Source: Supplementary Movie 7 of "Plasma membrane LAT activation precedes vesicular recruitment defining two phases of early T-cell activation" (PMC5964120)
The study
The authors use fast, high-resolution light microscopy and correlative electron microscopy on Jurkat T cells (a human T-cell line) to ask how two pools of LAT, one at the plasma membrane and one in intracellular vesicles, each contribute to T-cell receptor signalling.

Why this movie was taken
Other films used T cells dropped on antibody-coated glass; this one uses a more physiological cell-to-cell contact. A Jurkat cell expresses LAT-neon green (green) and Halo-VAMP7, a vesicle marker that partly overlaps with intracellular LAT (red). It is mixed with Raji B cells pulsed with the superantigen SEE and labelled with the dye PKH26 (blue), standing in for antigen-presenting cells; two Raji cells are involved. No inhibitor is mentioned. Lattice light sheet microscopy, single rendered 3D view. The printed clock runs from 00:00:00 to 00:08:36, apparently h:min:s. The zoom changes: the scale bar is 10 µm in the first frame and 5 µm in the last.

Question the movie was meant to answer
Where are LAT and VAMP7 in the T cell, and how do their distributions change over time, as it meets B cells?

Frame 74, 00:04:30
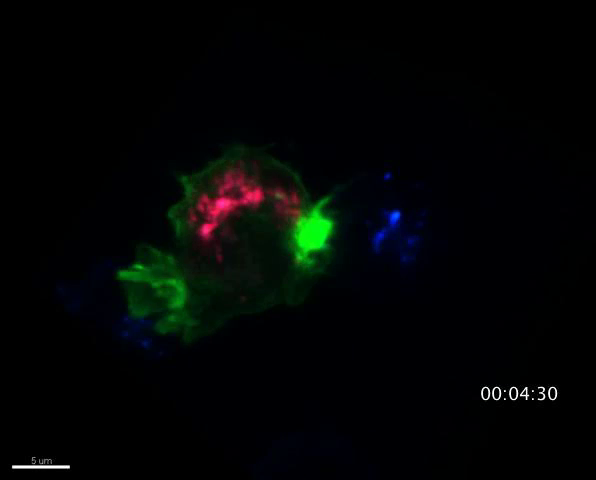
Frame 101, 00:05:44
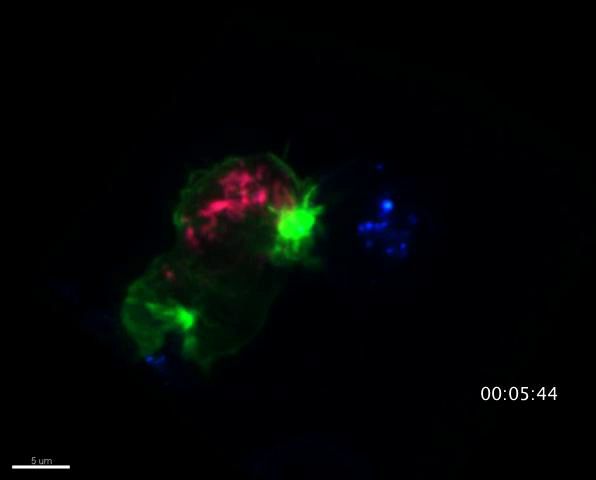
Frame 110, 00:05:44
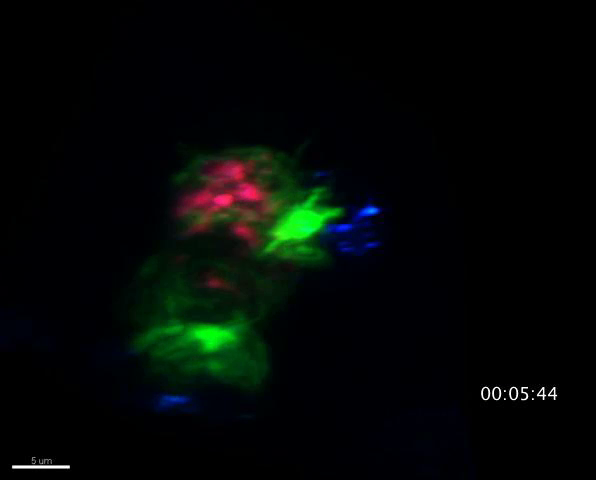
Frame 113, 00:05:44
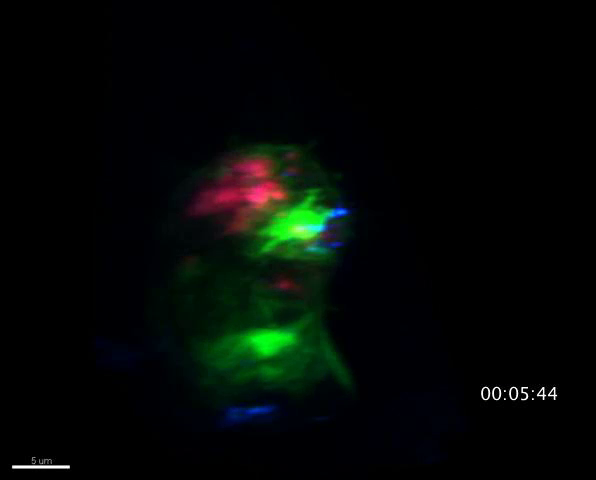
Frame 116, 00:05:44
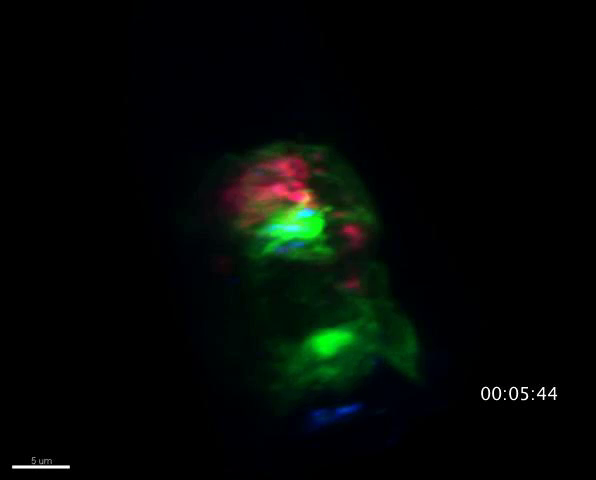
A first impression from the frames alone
Two B-cell contacts both concentrate LAT, but bulk VAMP7 ends beside only one. Seen: LAT becomes dense toward both Raji cells and both accumulations last to 8:36. Bulk VAMP7 comes to border the older one, and no VAMP7 is visible in the newer focus. The two contacts act as an internal comparison in one cell, with the same labels and bleaching history. Inference: LAT gathering in plasma membrane may be local and shareable between contacts, while vesicle traffic commits to one, perhaps through the centrosome. The newer contact is also younger, so it may simply not have reached the vesicle stage.

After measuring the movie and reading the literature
Two contacts gather LAT; vesicles favour the first
In one filmed T cell touching two antigen-presenting cells, the signalling protein LAT gathers at both contacts while VAMP7 vesicles end up beside only the first, as the source paper already reports; whether the vesicles are committed to that contact is untested.

What could not be tested comes first. No centrosome is labelled, no Raji cell lacks SEE, contact 2 is followed for less than five minutes, and there is one two-contact cell. Commitment of vesicle traffic to one contact therefore stays an inference.

The observation holds in that cell (1 of 1). LAT forms a dense focus toward each Raji cell, and both last to the end. Median VAMP7 distance from the older focus falls from 9.4 um at 1:03 to 2.5 um at 8:36; from the newer it goes 7.7, 11.3, then 6.8 um. VAMP7 within 2 um reaches 38% at the older focus and is zero at the newer throughout. The film's turn at 5:44 gives the same asymmetry in 3D, 6.5 against 11.6 um. A vesicle copied into the newer focus is detected in 49 of 51 frames at 30% brightness, but in only 4 of 51 at 20%, so dim vesicles are not excluded.

Several measurements narrow the interpretation. When contact 2 begins, VAMP7 is about equidistant, with only 30-44% nearer the older focus. From then to 5:44 the older focus moves to the VAMP7 pool rather than the reverse; VAMP7 itself shifts toward it only afterwards, while total red signal is falling by more than half. The newer focus's late approach is again focus movement. These movements are in the view frame, not a cell frame. At matched age of 240 s, the newer contact is as near to VAMP7 as the older for 31 of 99 choices of start time, although VAMP7 within 2 um is 2-7 points higher at the older one in all. A lone vesicle comes within 4.1 um of the newer focus. Contact age and cell deformation are live rivals.

Three other movies cannot test this: none has two contacts with VAMP7.

The source paper reports the finding. It states that robust LAT clusters formed at synapse 2 'even though the vesicular compartments were oriented toward synapse 1', citing this movie and Fig. 3d. Fig. 3d shows both synapses en face to 516 s; Supplementary Figure 2 holds no two-contact data. Reviews describe a T cell with two unequal contacts sending its centrosome to one, and granules reaching several targets before the centrosome.

So local LAT gathering without bulk VAMP7 nearby is seen in this cell and already published. What I add is caution: part of the apparent vesicle arrival is the contact moving.

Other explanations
(1) Contact 2 is too young, about 40%. FOR: at 240 s the median gap between contacts spans -0.59 to +1.79 um depending on start time, near zero in 31 of 99 choices. AGAINST: nearby VAMP7 at F1 exceeds F2 in all choices, and F2's late approach is not VAMP7 movement.
(2) Geometry and cell deformation, about 35% as the main cause (overlaps with 1). FOR: the approach to F1 until 5:44 and both F2 changes are focus movement; VAMP7 starts in the upper half with a dark, probably nuclear zone below. AGAINST: VAMP7 shifts toward F1 after 5:44, though in the view frame, not a cell frame.
(3) Projection or display artefact, below 5%. AGAINST: 3D at 5:44, implant control; dim vesicles and other times in 3D are not covered.
(4) Green at F2 is folded membrane rather than LAT clustering, about 15%. FOR: ruffles precede it, no control dye in the T cell. AGAINST: it condenses to a 1-2 um2 spot.

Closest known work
Nearest, opened: PMC5964120 (the source): same cell, same comparison, same conclusion about LAT. Left as new: only the measurements (near-equidistance at 3:51, age-matching, focus versus vesicle movement), which narrow the claim.
PMC3459186 (opened, passages): review citing Sedwick 1999; T cells on an ICAM-1 and an agonist-pMHC target polarize the MTOC to the pMHC one and actin to the other. Same: two contacts, centrosome to one. Differs: unequal targets, no LAT or VAMP7 described.
PMC5826174 (opened, passages): review citing Wiedemann 2006; granules may move to several targets at once before MTOC polarization. Cautions against obligatory commitment; original not opened.
PMC2791175, PMC4312978, PMC5897431 (opened, passages): nothing on two simultaneous contacts in passages returned.
PMC4448150, PMC7916135, PMC6599081 (abstracts only): granule timing and LAT-vesicle delivery. Depoil 2005 and Kuhn & Poenie 2002 are recalled leads, untested.

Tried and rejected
Artefact of view: rejected at 5:44 only. Display floor: rejected down to about 30% of the lone vesicle's brightness, not below. Paused frames 89-158 excluded from the time series. LAT amount between contacts: abandoned, F1 clipped. Contact age: tested over 99 start-time pairs, not excluded. My earlier statement that matched-age medians are equal at 240 s was for one start-time pair and is replaced by the range. Threshold choice (40, 60, 100): majority nearer F1 from 4:06 on for all; below half at 3:51.

